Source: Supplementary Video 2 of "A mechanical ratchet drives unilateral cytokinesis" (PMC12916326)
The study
The large first cells of the zebrafish embryo divide with a contractile actin band that has loose ends instead of a closed ring. The authors cut actin structures with a femtosecond laser and measure cytoplasm mechanics to ask how such a band is held and how it divides the cell.

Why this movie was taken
It tests whether the actin cortex, the layer around the band, could be what holds the band. Living embryos are filmed by spinning disk confocal microscopy. Grey is actin (the paper labels it with a fluorescent utrophin reporter; the exact line for this movie is not stated). The file seems to hold several clips with title cards. The text cites it for cuts of cortex away from the band, cuts of cortex after a wound-healing response was triggered (control), and cuts of the band with adjacent cortex; clip order is not certain. Ablation films are usually single planes every 200-300 ms. A clock is printed, probably min:s, and may restart with each clip. Scale bar 20 µm in the last clip.

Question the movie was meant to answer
How do the cortex and the contractile band each respond to a laser cut, and does the response differ between conditions?

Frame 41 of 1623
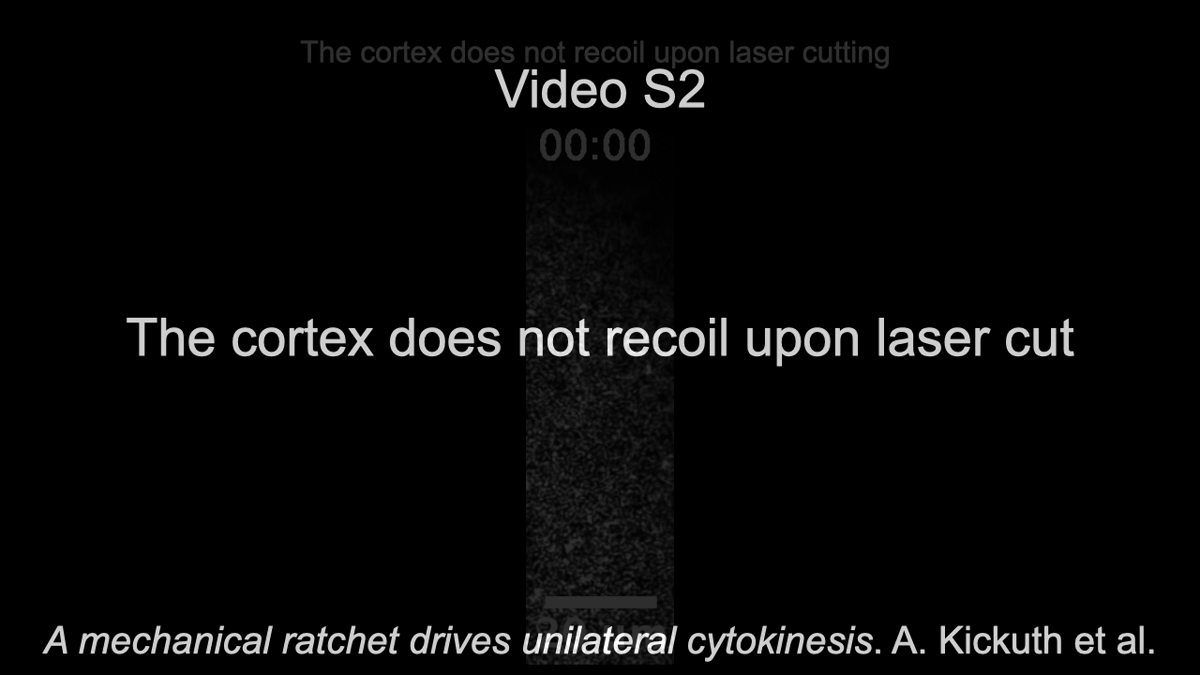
The zebrafish embryo begins as one very large cell sitting on yolk, and its first divisions use an actin band that spans only part of the cell and ends in loose ends. Normally, myosin motors pull on actin filaments to shorten such a band and draw the membrane inward. A closed ring can pull against itself, but a band with free ends needs something to hold it, or it should simply shrink along its own length. One candidate is the surrounding cortex, a thin, crosslinked actin meshwork under the membrane. If that meshwork is taut, cutting it should make the edges spring apart within seconds, at a speed set by tension against drag; if it carries little tension, the edges should barely move.

The cortex here is probably still intact: the clock reads 00:00, and the utrophin-labelled actin forms a fine, fairly even speckle of short filaments or small clusters, with no gap, bright rim or aligned cable. No band is recognisable, which fits a patch of cortex away from it. The clip is still fading in through the title card, so the weak signal says nothing about actin density. The card announces no recoil, but that is the authors' conclusion, and no cut has been seen yet.

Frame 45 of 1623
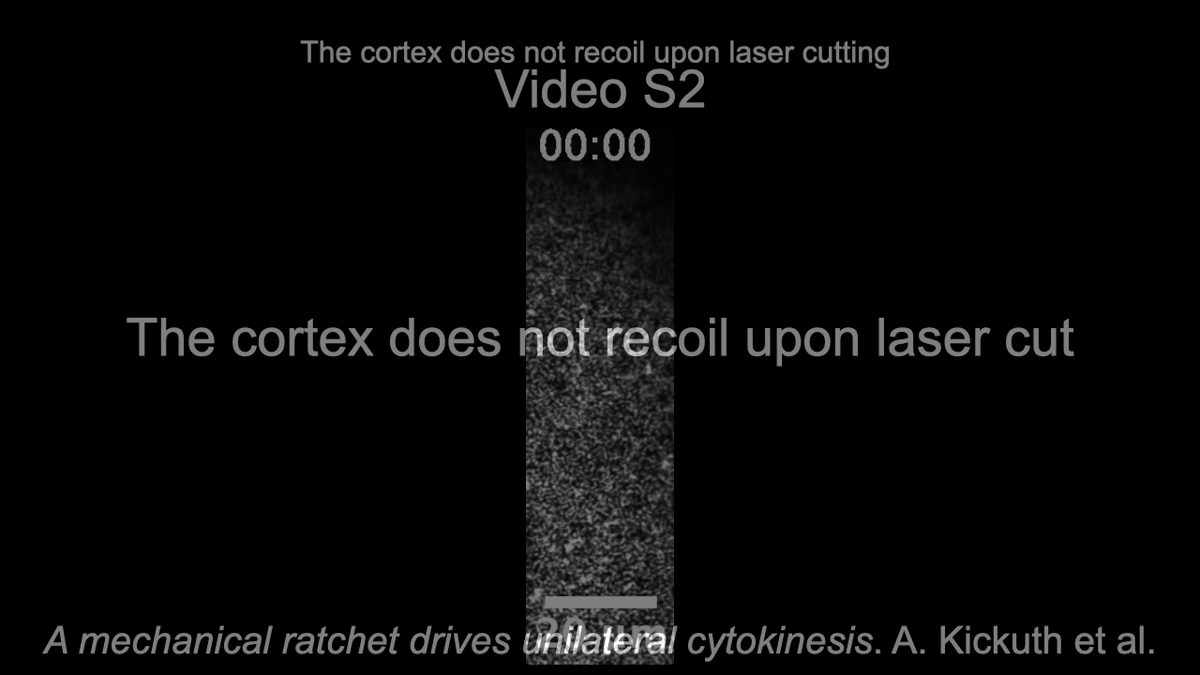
The cortex did not visibly change: the clock still reads 00:00 and the same actin clusters keep their places, so the brightening is the clip fading in, not actin assembly. The clearer view does show the resting state against which a cut must be judged. Utrophin-labelled actin forms short, randomly oriented strands and clusters with small dark gaps between them, plus a few denser patches. No bundles line up in any one direction, as they often do where actomyosin is pulled strongly along one axis. That hints at no strong directional tension here, but texture alone cannot measure tension, and an evenly stretched meshwork could look the same.

The actin signal fades toward one end of the strip, probably because the rounded cell surface curves out of the single focal plane there, although a thinner cortex is possible. The clusters will serve as landmarks for judging whether the cortex moves away from a cut.

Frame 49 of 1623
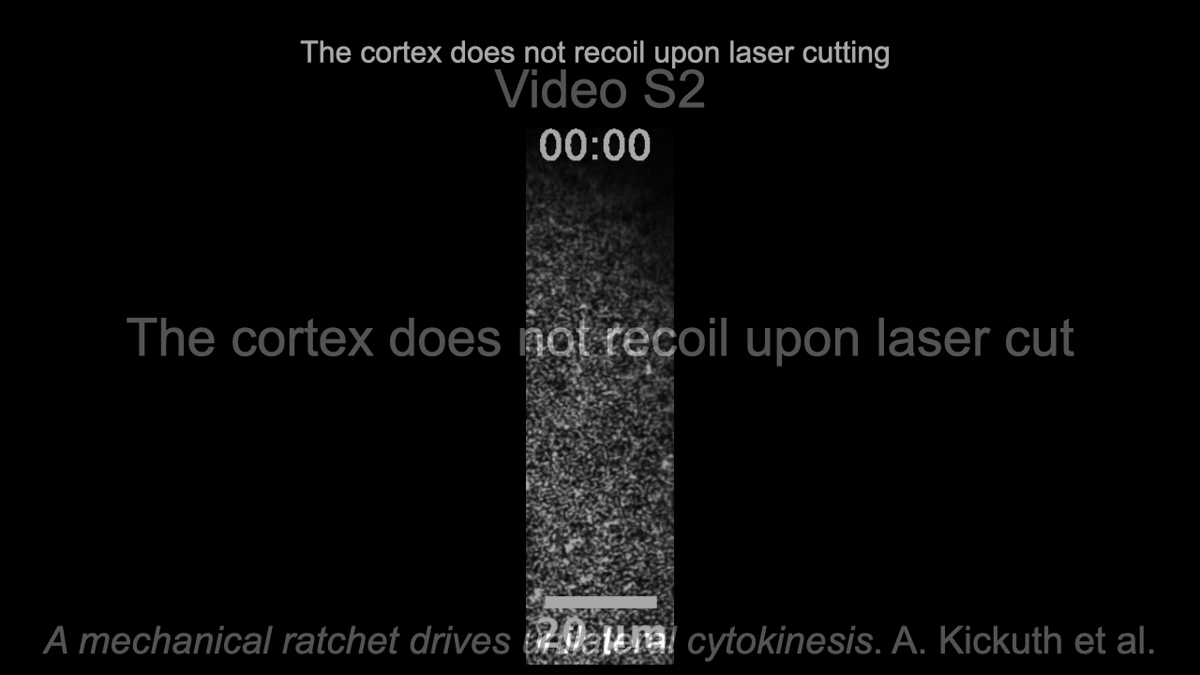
The cortex did not visibly change. The clock is still at 00:00 and the same actin clusters hold their positions as the clip finishes fading in, so this is probably one held image and can't show whether the living meshwork is still or turning over.

The 20 µm scale bar is now readable and sets the size of the system. The actin strands are under 1 µm thick, at about the resolution of the image, with gaps of similar size or slightly larger between them. The strip covers about 25 by 95 µm, a small patch of a cell that is usually several hundred micrometres wide at this stage. Cut edges that sprang apart by a few micrometres would therefore shift the landmark clusters by more than one mesh spacing and should be easy to see. A gap that stayed as narrow as the cut would point to low tension, or to drag or anchorage strong enough to hold the edges.

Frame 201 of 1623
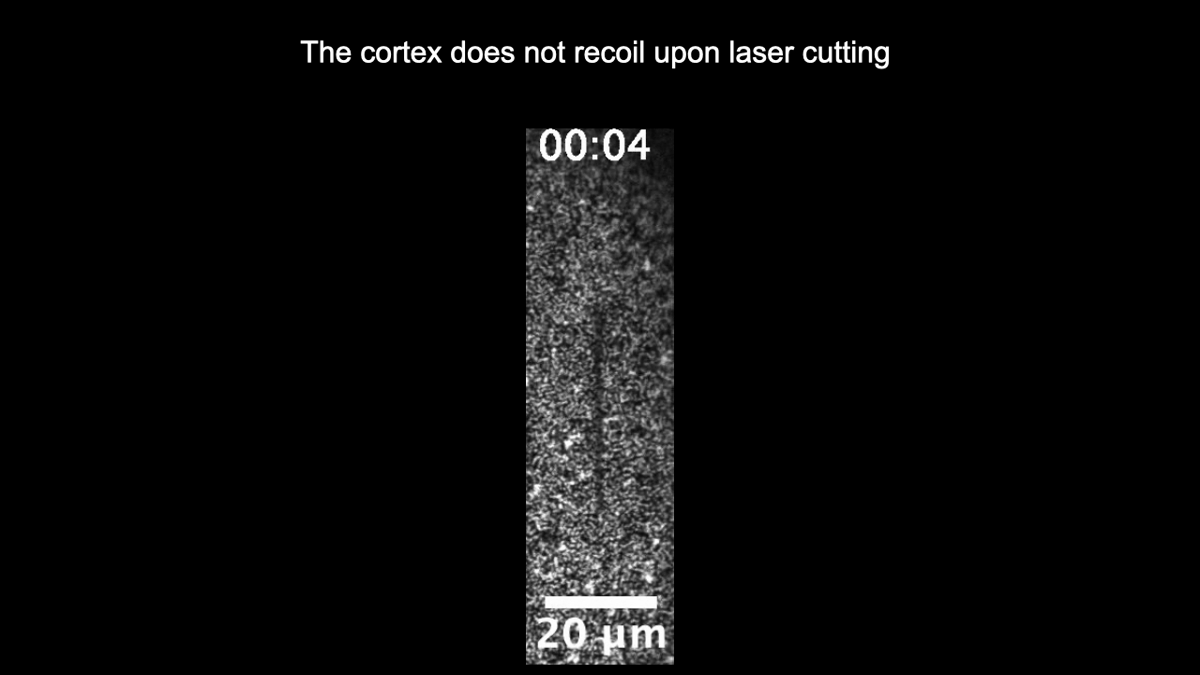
The cortex is now cut, and its edges hardly move, so this patch probably carries little tension across the cut. At about 00:02 the laser leaves a dark line roughly 37 µm long in the utrophin-labelled actin. It is only 1-2 µm wide, about one mesh spacing, and does not widen by 00:04. Clusters on either side keep the same sideways separation as before the cut. The whole meshwork shifts about 18 µm along the cut while the picture smears, probably because the sample was moved during cutting, so this is not recoil.

From 00:03 to 00:04 the line fades and its borders soften without being drawn together. Fresh actin or unbleached reporter may be entering the gap; a second or so is fast for full cortical repair. Bleaching without severing could also leave a narrow line, so a cut that does recoil is needed as a control. Strong drag or anchorage could also hide tension.

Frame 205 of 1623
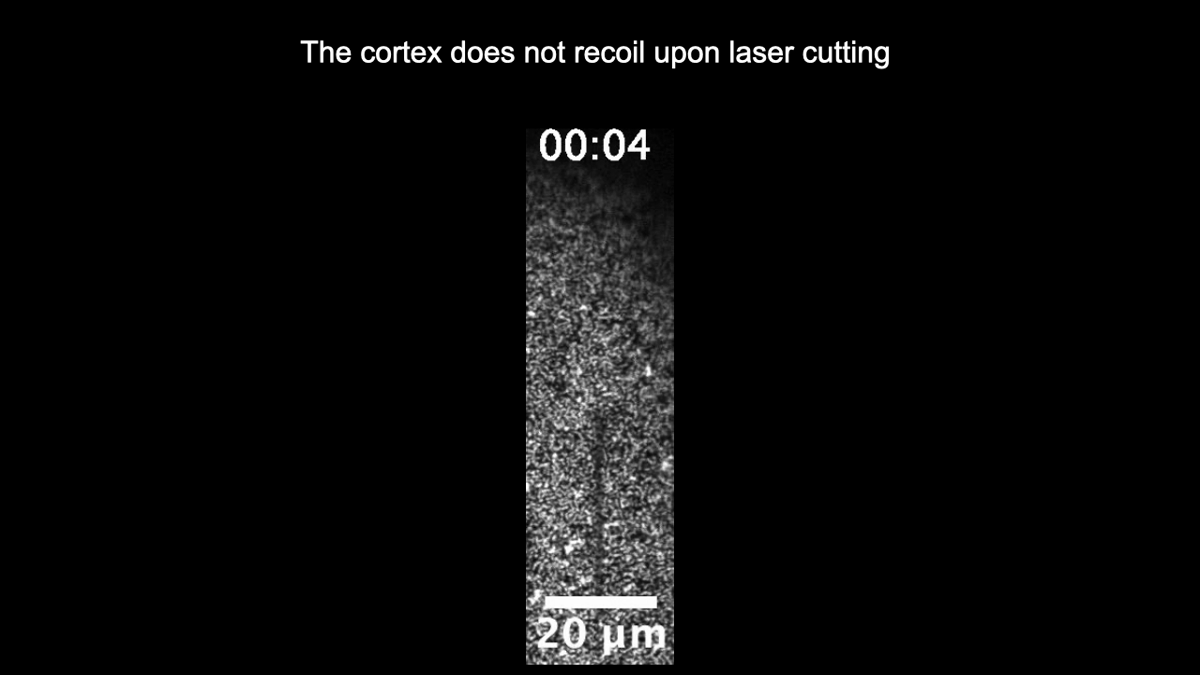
The cut cortex still shows no recoil: the whole meshwork slides about 19 µm along the cut as one rigid sheet, without opening it. Clusters near the cut and far from it move by nearly the same amount, and a pair flanking the line stays about 7 µm apart. A tension release would move the two sides away from each other, fastest at the edges. Cortical flow is also unlikely, since flows in other cells usually run at around 0.1 µm per second and this shift takes less than a second. The shift exactly reverses the one made during cutting and brings the meshwork back to within about 0.3 µm of where it lay before the cut, so the sample was moved past the laser and then returned.

The dark line remains 1-2 µm wide and about as faint as before, with no bright actin rim, so there is no sign of a contractile wound response yet. The dim region at one end is the same one seen before the cut, which fits a cell surface curving out of focus there. That the patch returns without distortion also means that cutting and repositioning left no lasting strain in the meshwork. Low tension and strong anchorage remain equally possible.

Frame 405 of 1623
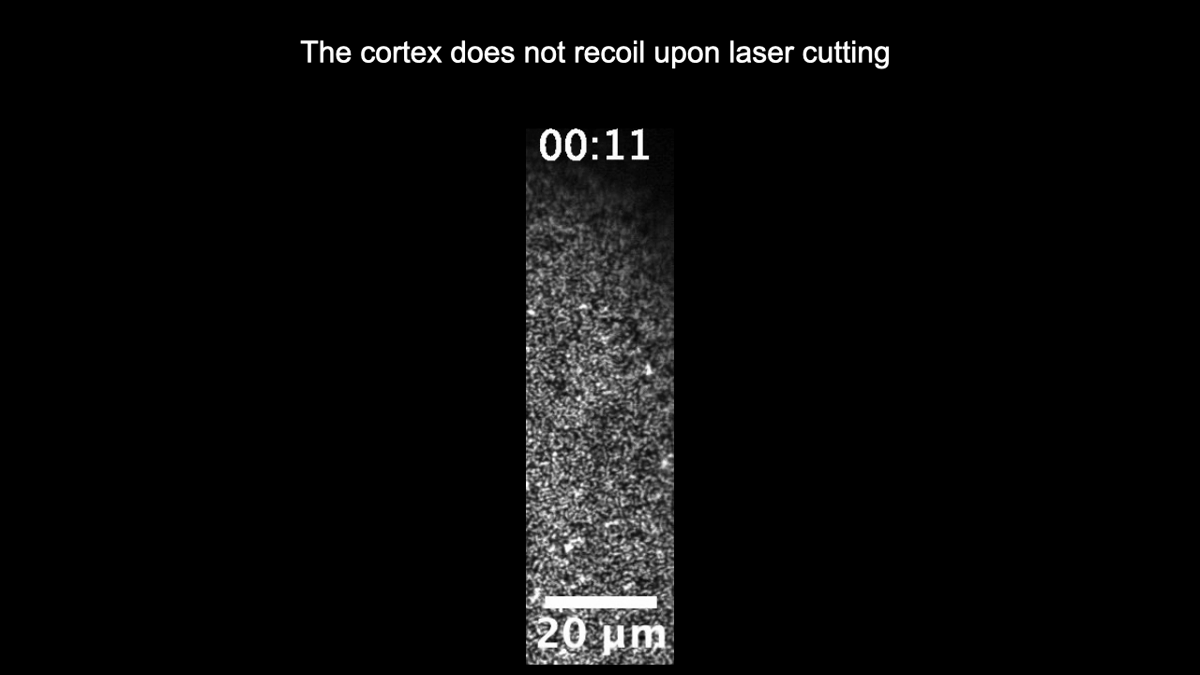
The cortex loses its cut mark without ever springing open, which strengthens the case that this patch carries little tension. The dark line is still faint at 00:07, barely distinguishable by 00:09 and merged with the surrounding speckle by 00:11, about 9 seconds after the cut. It fills in place: utrophin-labelled clusters on both sides stay where they were, so the edges neither retreat slowly nor get pulled together. That weakens the idea that drag merely delayed a recoil, although firm anchorage or very high drag could still hide tension.

The refilling is probably local. New actin could assemble in the gap, or unbleached utrophin reporter could bind filaments that survived; the reporter alone can't separate these. The landmark clusters persist throughout, so the meshwork isn't being replaced wholesale. No bright actin rim forms, whereas wounded frog eggs build a contractile actin ring over tens of seconds to minutes. A strong wound response is therefore not visible here, at least by 00:11.

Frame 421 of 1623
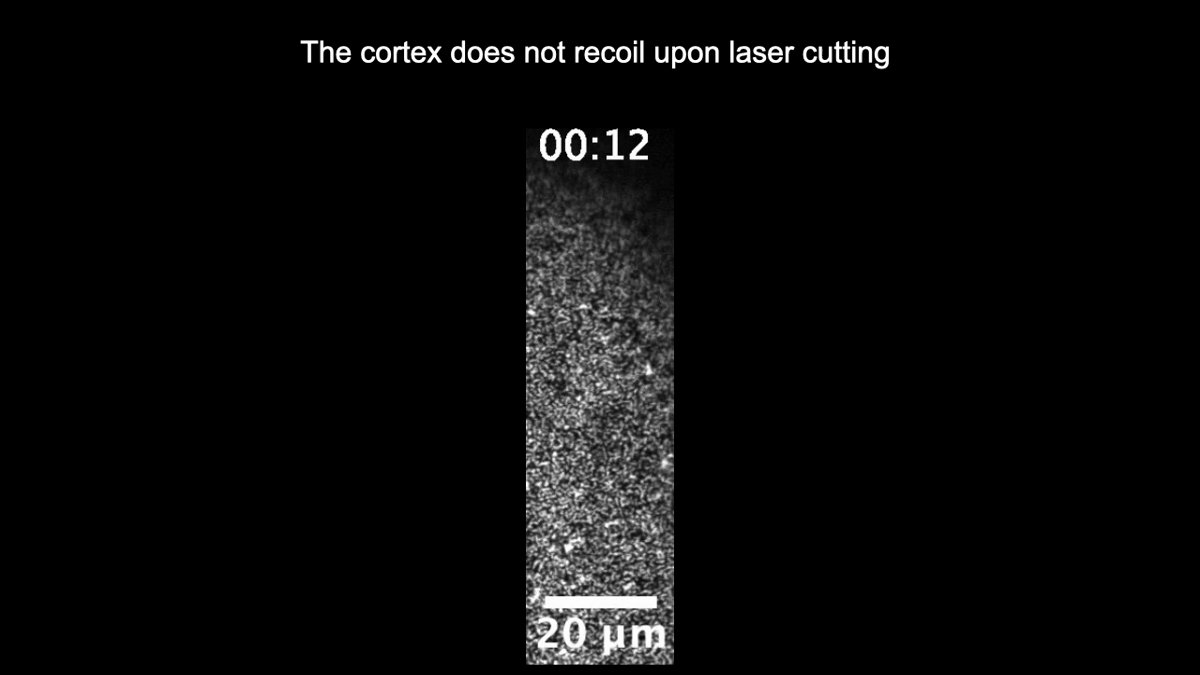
The cortex did not visibly change between 00:11 and 00:12. The utrophin-labelled landmark clusters keep their positions and spacing, and no gap reopens where the cut mark had been, now about 10 seconds after the laser pass. A meshwork holding tension against ordinary viscous drag would be expected to have spread by now, so the lack of any late movement again favours low tension in this patch, with firm anchorage still the alternative.

Much of the fine mesh around the clusters is also recognisable across this second, so the actin network persists for longer than that. The filling of the cut line therefore looks like a local event rather than a sign that the whole cortex rebuilds itself within a second. No actin-rich rim or inward flow has appeared, so there is still no visible wound response to explain the edges staying together.

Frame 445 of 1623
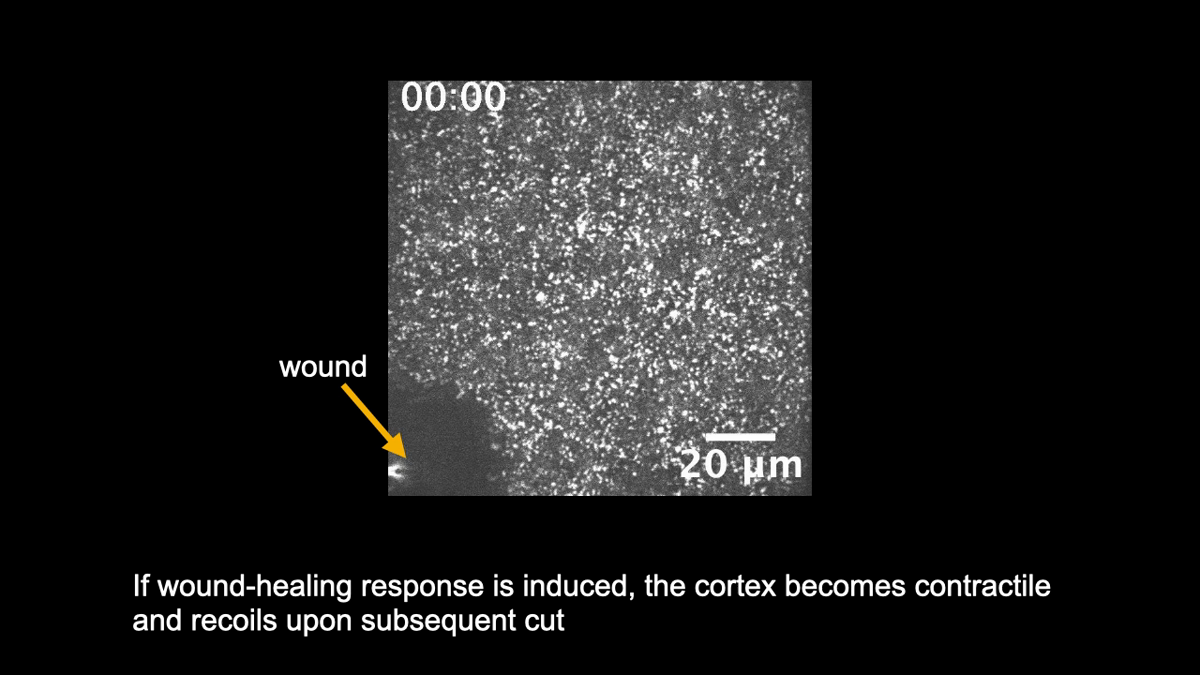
The movie now moves to the control this test needed: a cortex that has been wounded first, so that the repair response can make it contractile before a second cut. In other large eggs, calcium entering through a wound activates Rho GTPases, which assemble actin and myosin around the hole and put the nearby cortex under tension. If that happens here, a recoil would show that the laser severs this cortex and that drag or anchorage does not always hide tension.

The wound clears utrophin-labelled actin from a region at least 30 µm across, cut off by the field edge, with one bright actin spot inside that could be early repair or damaged material. Its border has no continuous actin ring. Elsewhere actin forms separate bright clusters rather than the fine mesh of the first clip, possibly through wound-induced remodelling, though different display contrast or cell-cycle stage could contribute. The clock reads 00:00 and no second cut is visible, so the contractility and recoil announced on the card are still to be seen.

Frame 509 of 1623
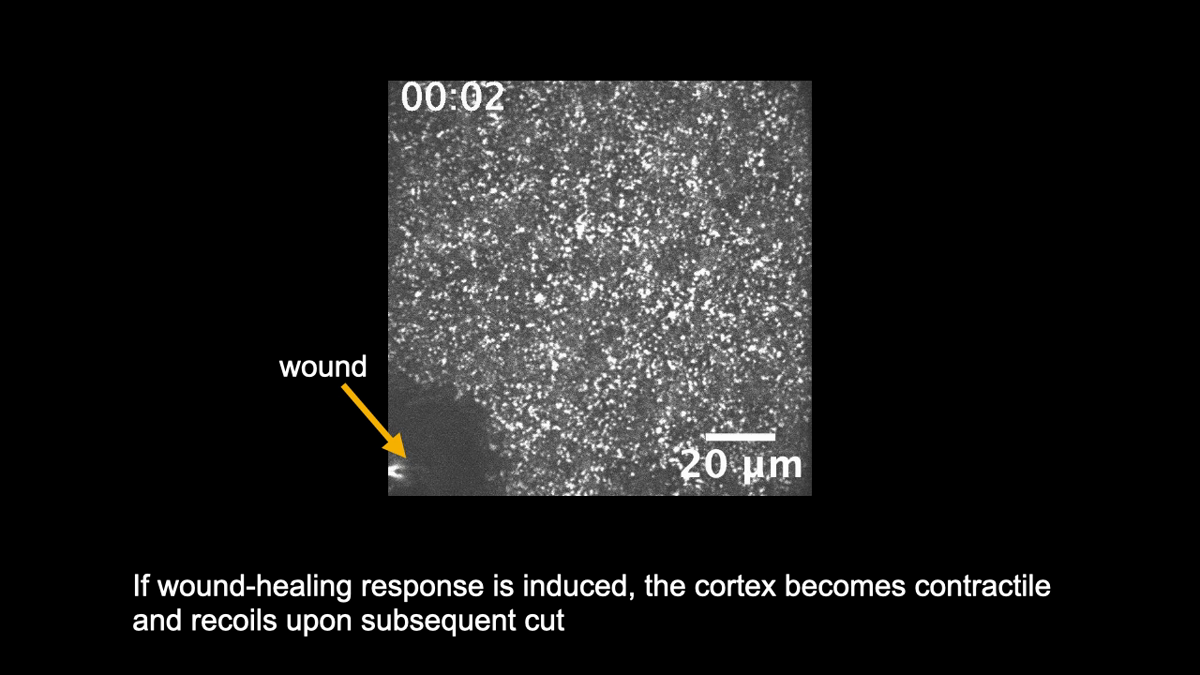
The wounded cortex is already contracting toward the wound before the second cut. From 00:00 to 00:02 its utrophin-labelled clusters keep their pattern but creep inward: those within about 20 µm of the wound move roughly 0.7 µm, those farther out only about 0.3 µm. The paths converge on the wound from different directions, so this is cortical flow rather than movement of the whole sample. At about 0.3 µm/s near the wound it resembles the directed actin flow that other wounded cells use to bring actin to the hole [PMC9497110], and actomyosin pulling is the likely motor, although myosin isn't labelled here.

The wound stays open and its border still lacks a continuous actin ring, so the flow does not depend on a visible ring. The unwounded patch in the first clip showed no such flow. The interval also sets the baseline for the second cut: cortex is moving steadily inward everywhere, so released tension must appear as a difference in speed between the two sides of the new cut.

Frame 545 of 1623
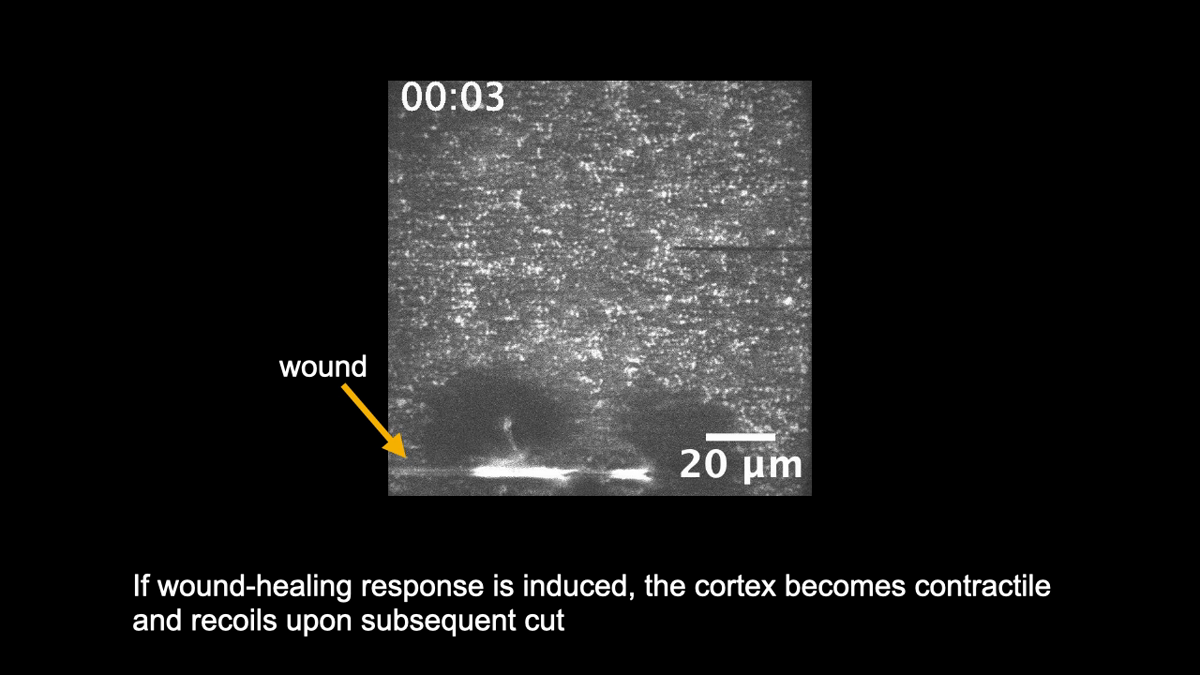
The wounded cortex has now received its second cut, but it hasn't yet visibly recoiled. From about 00:02 to 00:03 the whole sample slides about 70 µm past a fixed laser spot, which scores a dark line into the utrophin-labelled actin. At least 40 µm of the line is in view, and it is still only 1-2 µm wide. The apparent alignment of actin during this time is motion blur, not fibres forming under tension. Less than a second after cutting, and with motion barely over, the narrow line can't yet be compared with the first clip.

The cut runs roughly parallel to the wound, about 35 µm from its edge, so it would release any tension pulling cortex toward the wound. The movement also corrects the earlier view: the wound is a larger, two-lobed clearing, and its "spot" was the end of an elongated bright structure, possibly dense repair actin or laser-damaged, autofluorescent material.

